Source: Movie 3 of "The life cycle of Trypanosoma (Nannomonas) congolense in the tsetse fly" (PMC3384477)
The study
The authors infect laboratory tsetse flies (Glossina morsitans morsitans) with the parasite Trypanosoma congolense, savannah strain 1/148, through a bloodmeal, dissect the flies 2 to 78 days later, and compare the trypanosomes found in the different organs.

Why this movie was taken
It is part of the examination of the cibarium, a widening of the alimentary tract between the proboscis and foregut, whose chitin-lined walls act as a pump for sucking blood. Cibaria were dissected into a drop of saline; the text describes examining them 77 days after infection, but the age of this particular fly is not stated. Single panel of unlabelled tissue in transmitted light, probably phase contrast (not stated for the movie). No fluorescent marker is mentioned, so the colours report no label. There is no printed clock, scale bar or structure label; frame interval, playback speed and magnification are not given.

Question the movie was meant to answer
Are trypanosomes to be seen in the cibarium of an infected fly, and if so, where are they and what do they do?

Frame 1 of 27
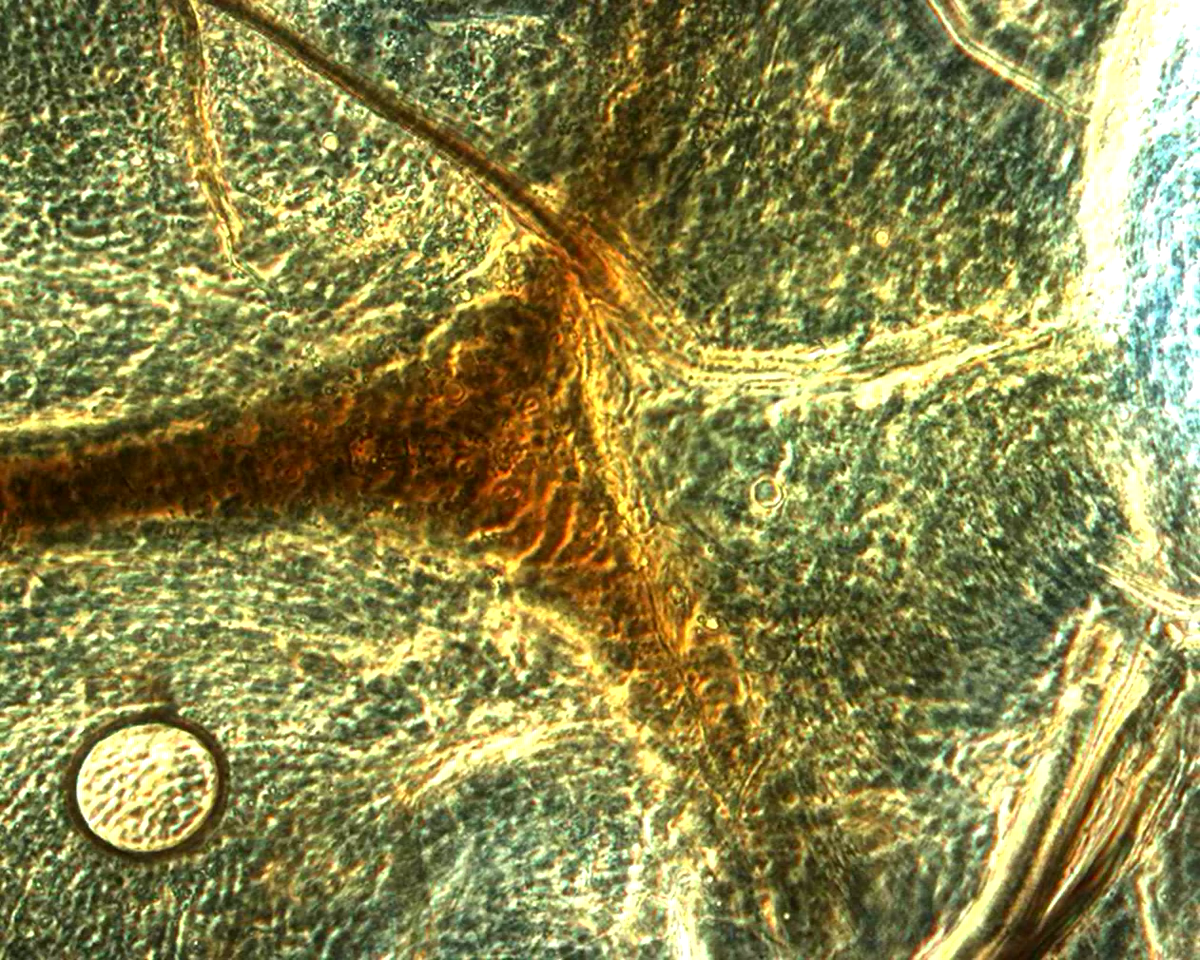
The organ here is probably the tsetse cibarium, the blood-sucking pump between proboscis and foregut. Its tanned, stiff cuticle absorbs light, so I take the dense funnel that narrows to a stem for the chitin-lined chamber. The surrounding granular, finely striated tissue is probably muscle and other head tissue. In life, dilator muscles pull on the flexible wall to enlarge the lumen and draw blood in, and the wall's recoil probably drives it on toward the gut.

For *T. congolense* this is a passage and also a possible place to settle. In other work, parasites migrate forward from the midgut through the proventriculus to the mouthparts, where they attach by the flagellum to the walls of the food canal and cibarial pump and multiply as epimastigotes (PMC5957336). The movie asks whether trypanosomes occupy the pump, and whether they swim or are attached.

At this moment the dissected organ lies in saline, and a single frame cannot show whether anything moves. The coarse, wavy, parallel lines at the flared end could be trypanosomes side by side, but folds in the lining would look similar. A thin dark thread hugging the small round body beyond the flared end is a better candidate for a single parasite. No parasite is certain yet: threads that re-bend would be living cells, and lines that stay rigid would be cuticle.

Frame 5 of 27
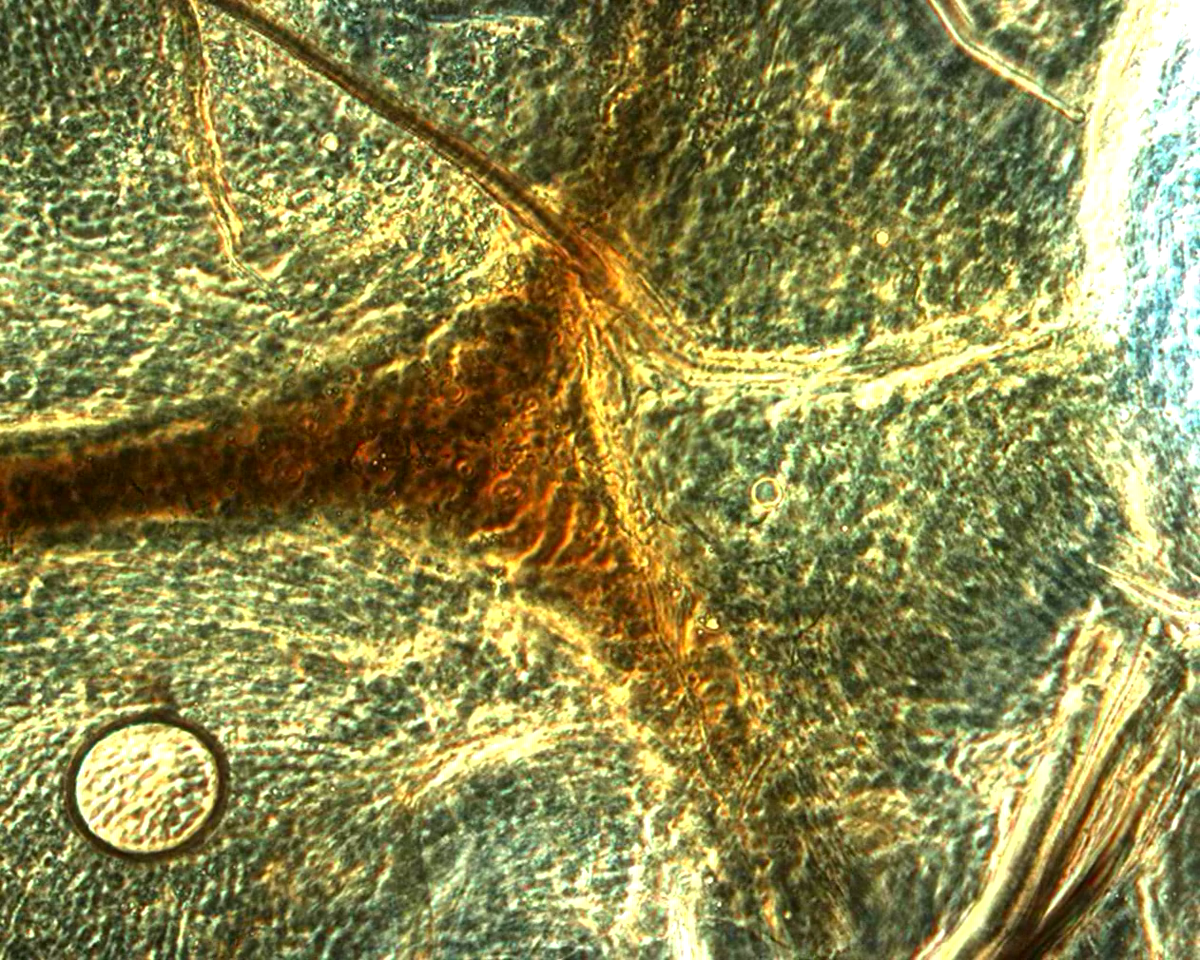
Living trypanosomes are almost certainly flexing at several places beyond the flared end, while the pump itself lies still. In the tissue on the far side of the curved arm, one long slender cell comes into view and then bends along its length from frame to frame, and a neighbour changes from a nearly straight line to a tight inverted U. A third thread wraps round the tip of a thin tube near the edge of the tissue. The thread hugging the small round body slides along it, and a short wave comes into view on the body's near side. Re-bending along the length is what a flagellum attached along the cell body would produce, and drift or focus would not do this to single threads beside a sharp, still background.

The slender wavy lines at the flared end keep the same shape and spacing throughout, so they are probably folds or ridges in the chitin lining rather than cells. The pigmented cuticle keeps its outline and the presumed muscle does not shorten, unsurprising for an organ cut out into saline, probably without the nervous input that drives feeding.

The cells stay within about a body length of where they appear. This could mean attachment, trapping in tissue, or cells beating without progress, and their depth relative to the lumen is unknown.

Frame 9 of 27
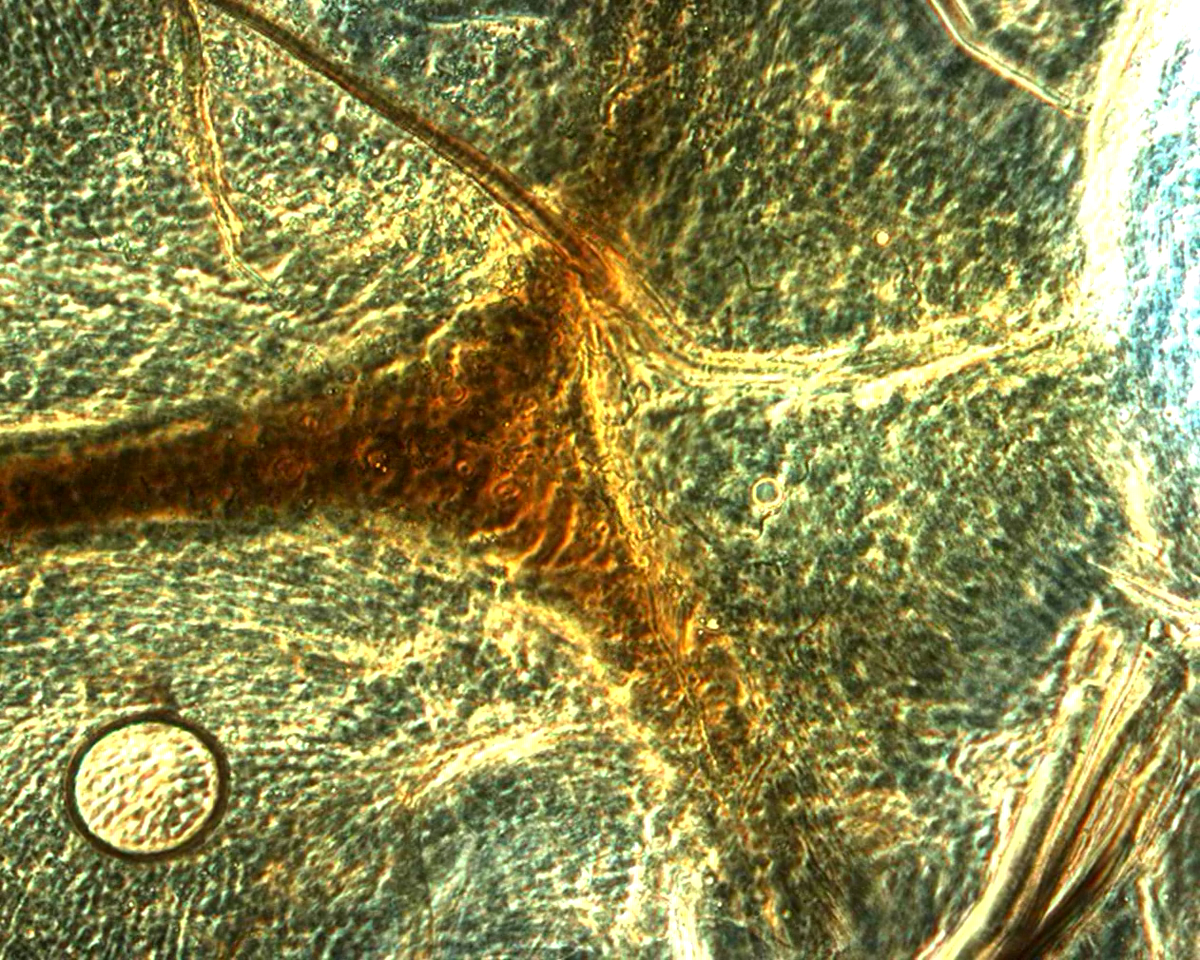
Trypanosomes keep beating in place around the resting pump, and single cells can now be followed. Beyond the curved arm, one slender cell passes in successive frames from an inverted U to shallow waves and then to a long step-shaped bend, without leaving its patch of tissue. Its neighbour nearer the arm keeps its lie while bends change along it. Against the small round body, a thread swings from one curve to another just below it and a second flexes above it, while the body itself stays put.

In the corner between the flared end and the curved arm, another thread arches, flattens, folds into a narrow loop and arches again. Its lower part holds its place against the cuticle while its outer part does the bending. A cell held at one end would look like this, but so would one with its end caught in folds.

The cuticle folds and the round body keep their sharpness, so a focus change does not explain these shapes. Granules near the stem also jitter, but that could be Brownian motion in damaged tissue and need not involve parasites. The wavy ridges in the funnel stay rigid, as cuticle should. Nothing shows whether the cells lie in the lumen, in the surrounding tissue or in the saline above.

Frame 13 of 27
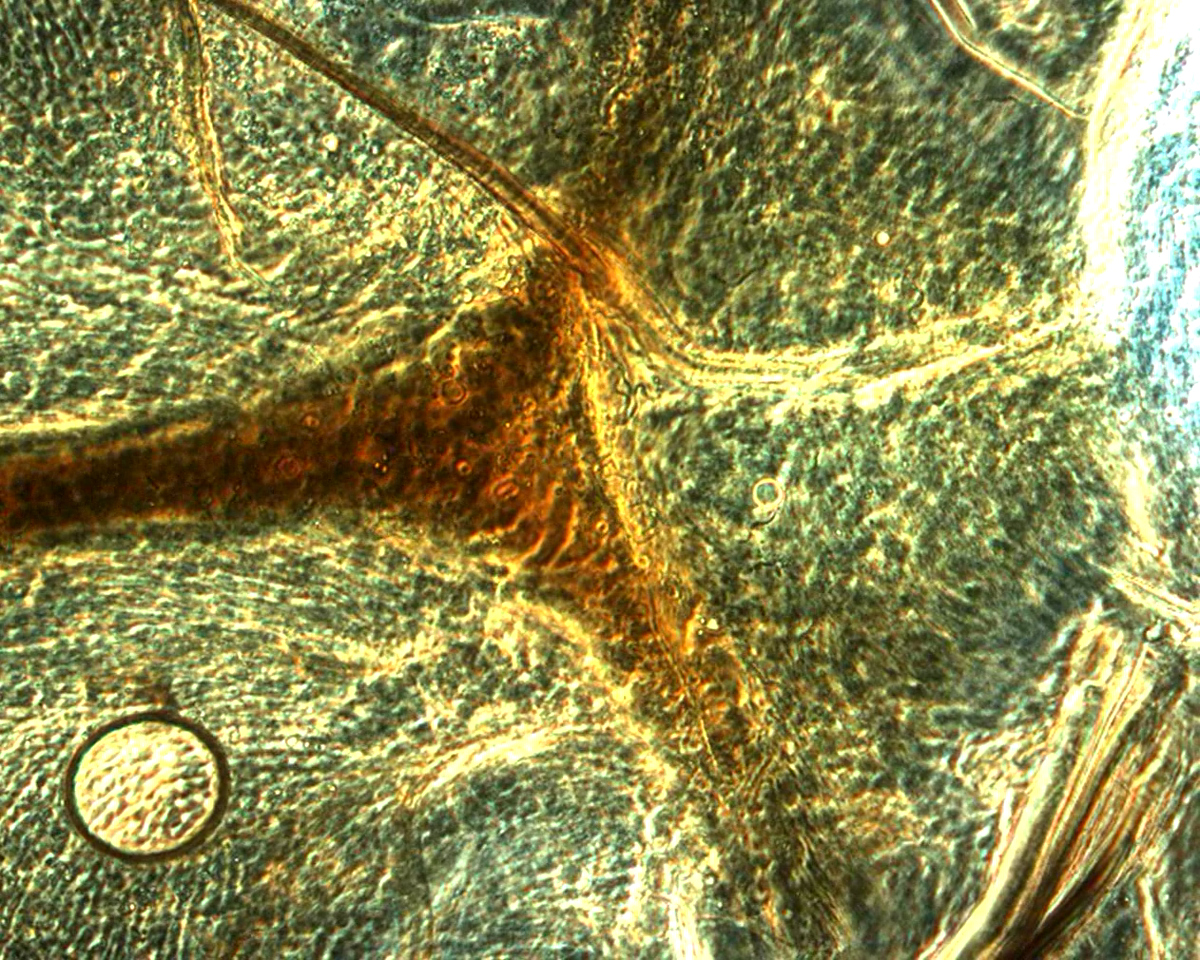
Two trypanosomes are probably beating side by side in the corner between the flared end and the curved arm. Their lower ends lie together against the cuticle and hold their place, while their outer parts fold, arch and straighten from frame to frame. In other work, *T. congolense* epimastigotes attach by the flagellum to the walls of the cibarial pump (PMC5957336), and cells held at one end would behave like this. The contact itself is not resolved, so the ends could instead be caught in folds.

Beyond the curved arm, a neighbour carries several waves along its body at once, then bends into a U and flattens, staying in the same patch of tissue. Near the small round body, one thread flexes above and another re-bends below while the body stays put. Along the flared margin, loop-like threads also change shape. Movement at many separate sites, with the ridge, funnel folds and small rings all still, rules out a pump stroke or drift of the whole organ as the cause.

None of these cells makes a long swimming path. Their place inside or outside the lumen is still unclear, and the coarse wavy ridges in the funnel remain still, as expected of chitin.

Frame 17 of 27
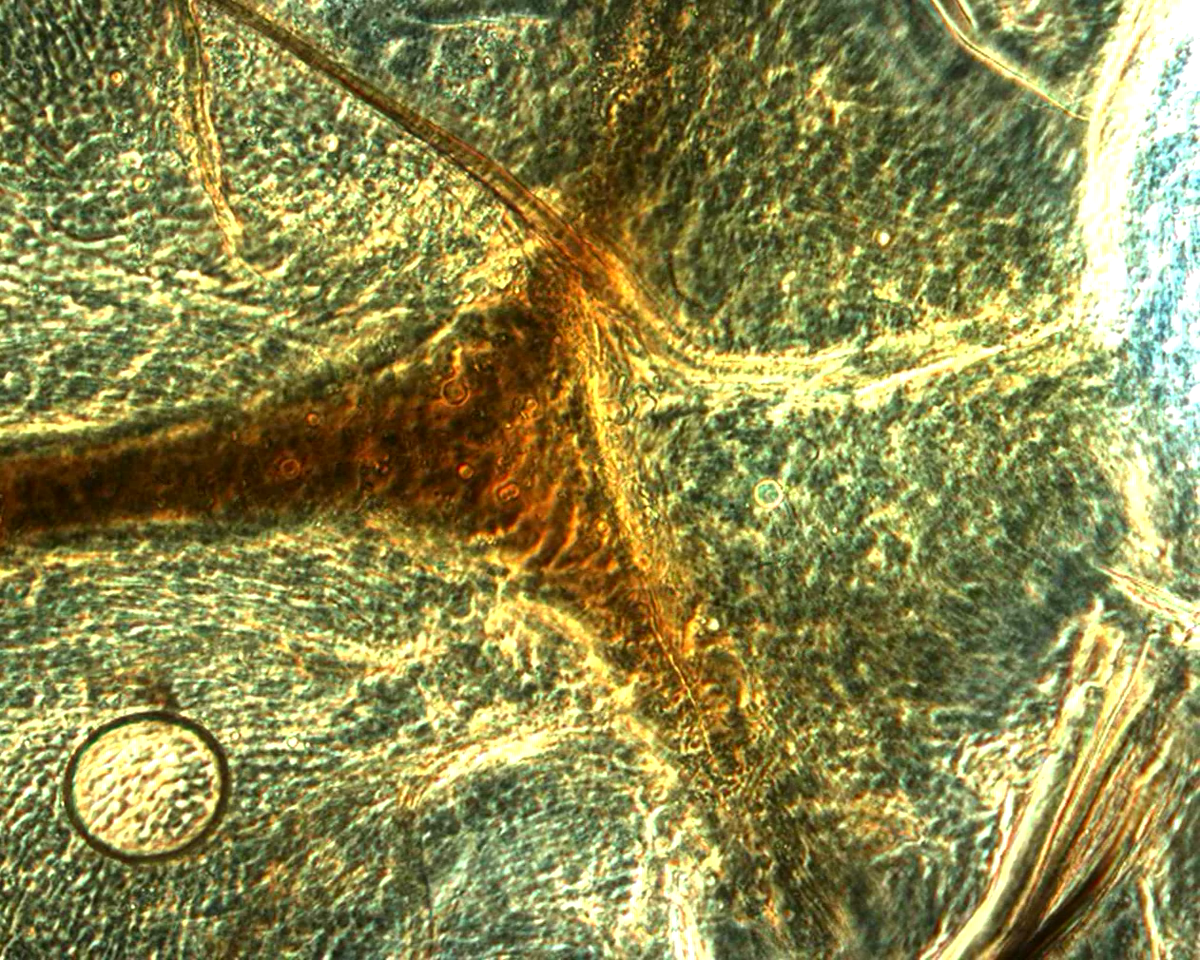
The paired trypanosomes in the corner between the flared end and the curved arm go on beating with their lower ends held close together. They run parallel as two waves, then one folds outward into a broad arch whose free side reaches toward the dark patch beyond. The outer parts travel much farther than the lower ends, which fits cells held at one end, although entanglement in folds would look similar.

Beyond the curved arm, the cell seen earlier bends more sharply and then mostly slips out of focus, while a second dark thread sharpens beside it. The long cell nearer the arm swings over into a new orientation. Above the small round body a thread keeps flexing, while the one below it fades from view. A small shift in focal plane contributes to these appearances and losses, because the round body gains a darker centre and a fine straight line sharpens along the arm of cuticle. It does not explain threads that bend while both they and the nearby cuticle stay sharp.

The pump wall and the tissue around it stay at rest again, as expected of tanned cuticle and muscle no longer driven to feed. The small rings over the funnel stay in place and are probably droplets or surface structures. Any attachment to the wall remains unproven.

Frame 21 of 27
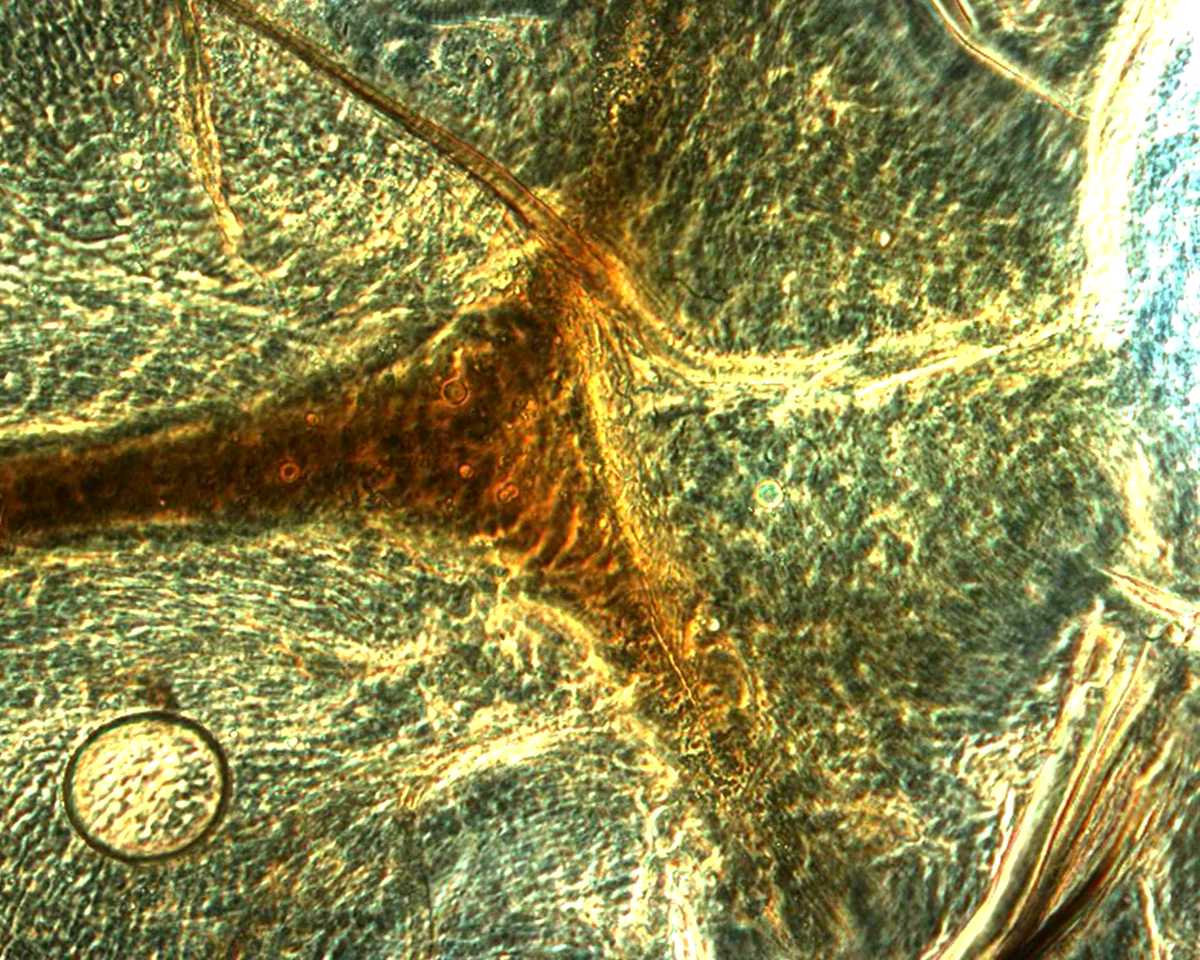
A slender, flexible cell, most likely a trypanosome, is flexing in the pocket beyond the curved arm of cuticle, close to the flared end of the pump. Its thin dark thread can be followed through this interval: it starts as a steep, bent line and ends as a longer, shallow wave, while the cuticle next to it stays sharp and still. The cell that had been beating beside it has now almost gone from the focal plane.

The flagellum, which in trypanosomes runs along the cell body and bends it, is probably driving this movement. In the corner between the flared end and the arm, the presumed pair still beats: one zigzags against the cuticle while the other arches outward, its far side reaching the same dark patch repeatedly. Above the small round body, two threads now curve beside each other, and both change their bends.

All these cells stay in roughly the same spots. Staying put could mean attachment, best supported in the corner pair, but no contact with the wall is resolved, and a confined or slowly tumbling cell would look similar. Whether they lie in the lumen is still uncertain. The pump itself remains at rest.

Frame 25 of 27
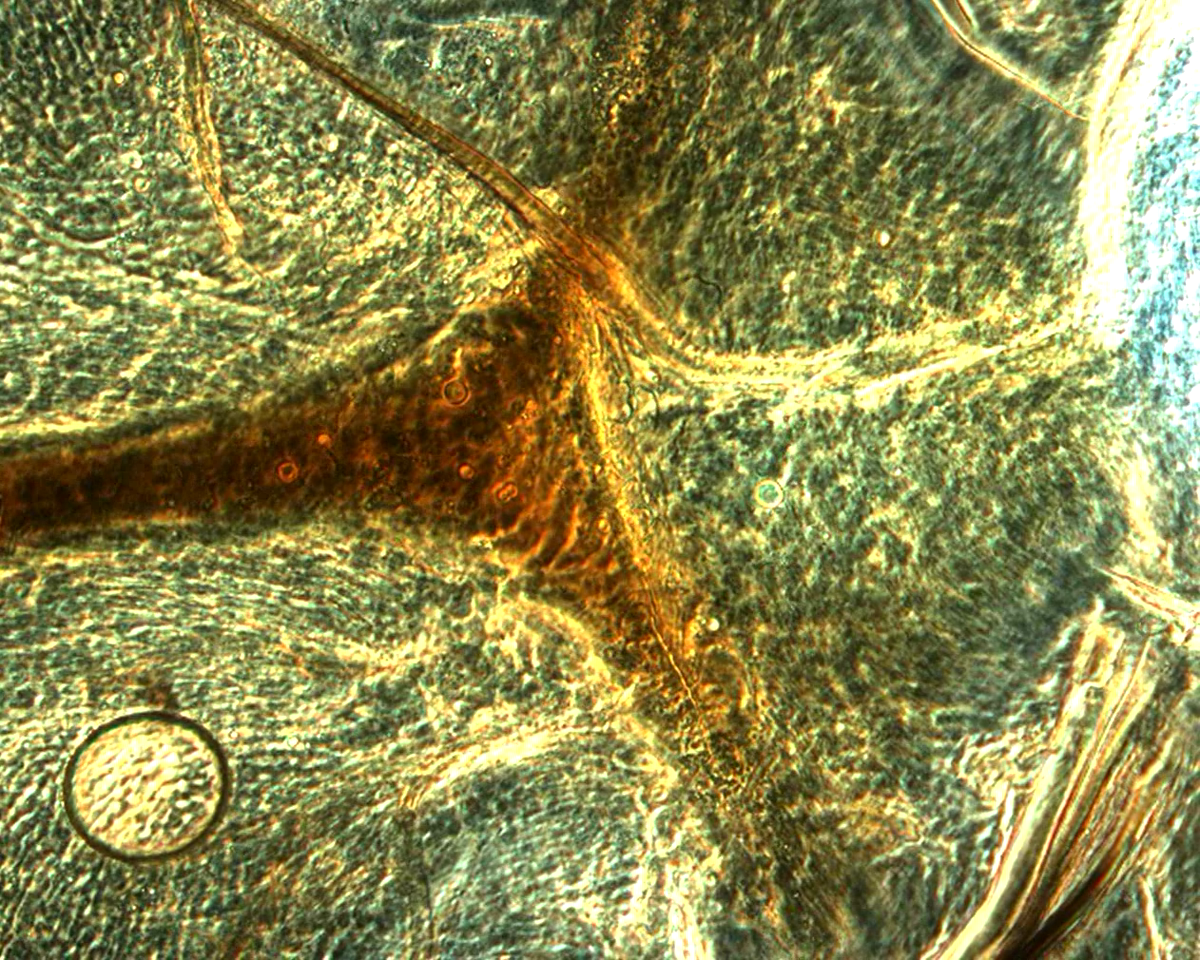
A trypanosome is probably tugging on a small round body, perhaps a droplet, over the pigmented stem of the pump. The body barely moves at first. A slender, bent dark thread then sharpens beside it and reaches it, and the body shifts two to three of its own diameters toward the thread, across the stem and toward the flared end, slowing as the thread becomes shorter and fainter. The neighbouring rings and the cuticle stay put, so drift, flow or a pump stroke does not easily explain this. A cell beating its flagellum while in contact with the body could pull it along, although the contact could be only apparent overlap, or the body and thread could be one swollen cell.

Above the small round body beyond the flared end, two slender cells cross and loop over each other, curl into a ring and then fade, probably as they leave the focal plane. In the pocket beyond the curved arm, the presumed trypanosome re-bends from a shallow wave to a compact S without leaving. In the corner by the flared end, one thread returns to nearly the same broad arch several times with its outer side ending in the same dark patch, as a beating cell held in place would do. All these sites favour living, motile cells, but none resolves a contact with the wall or settles whether they lie in the lumen.

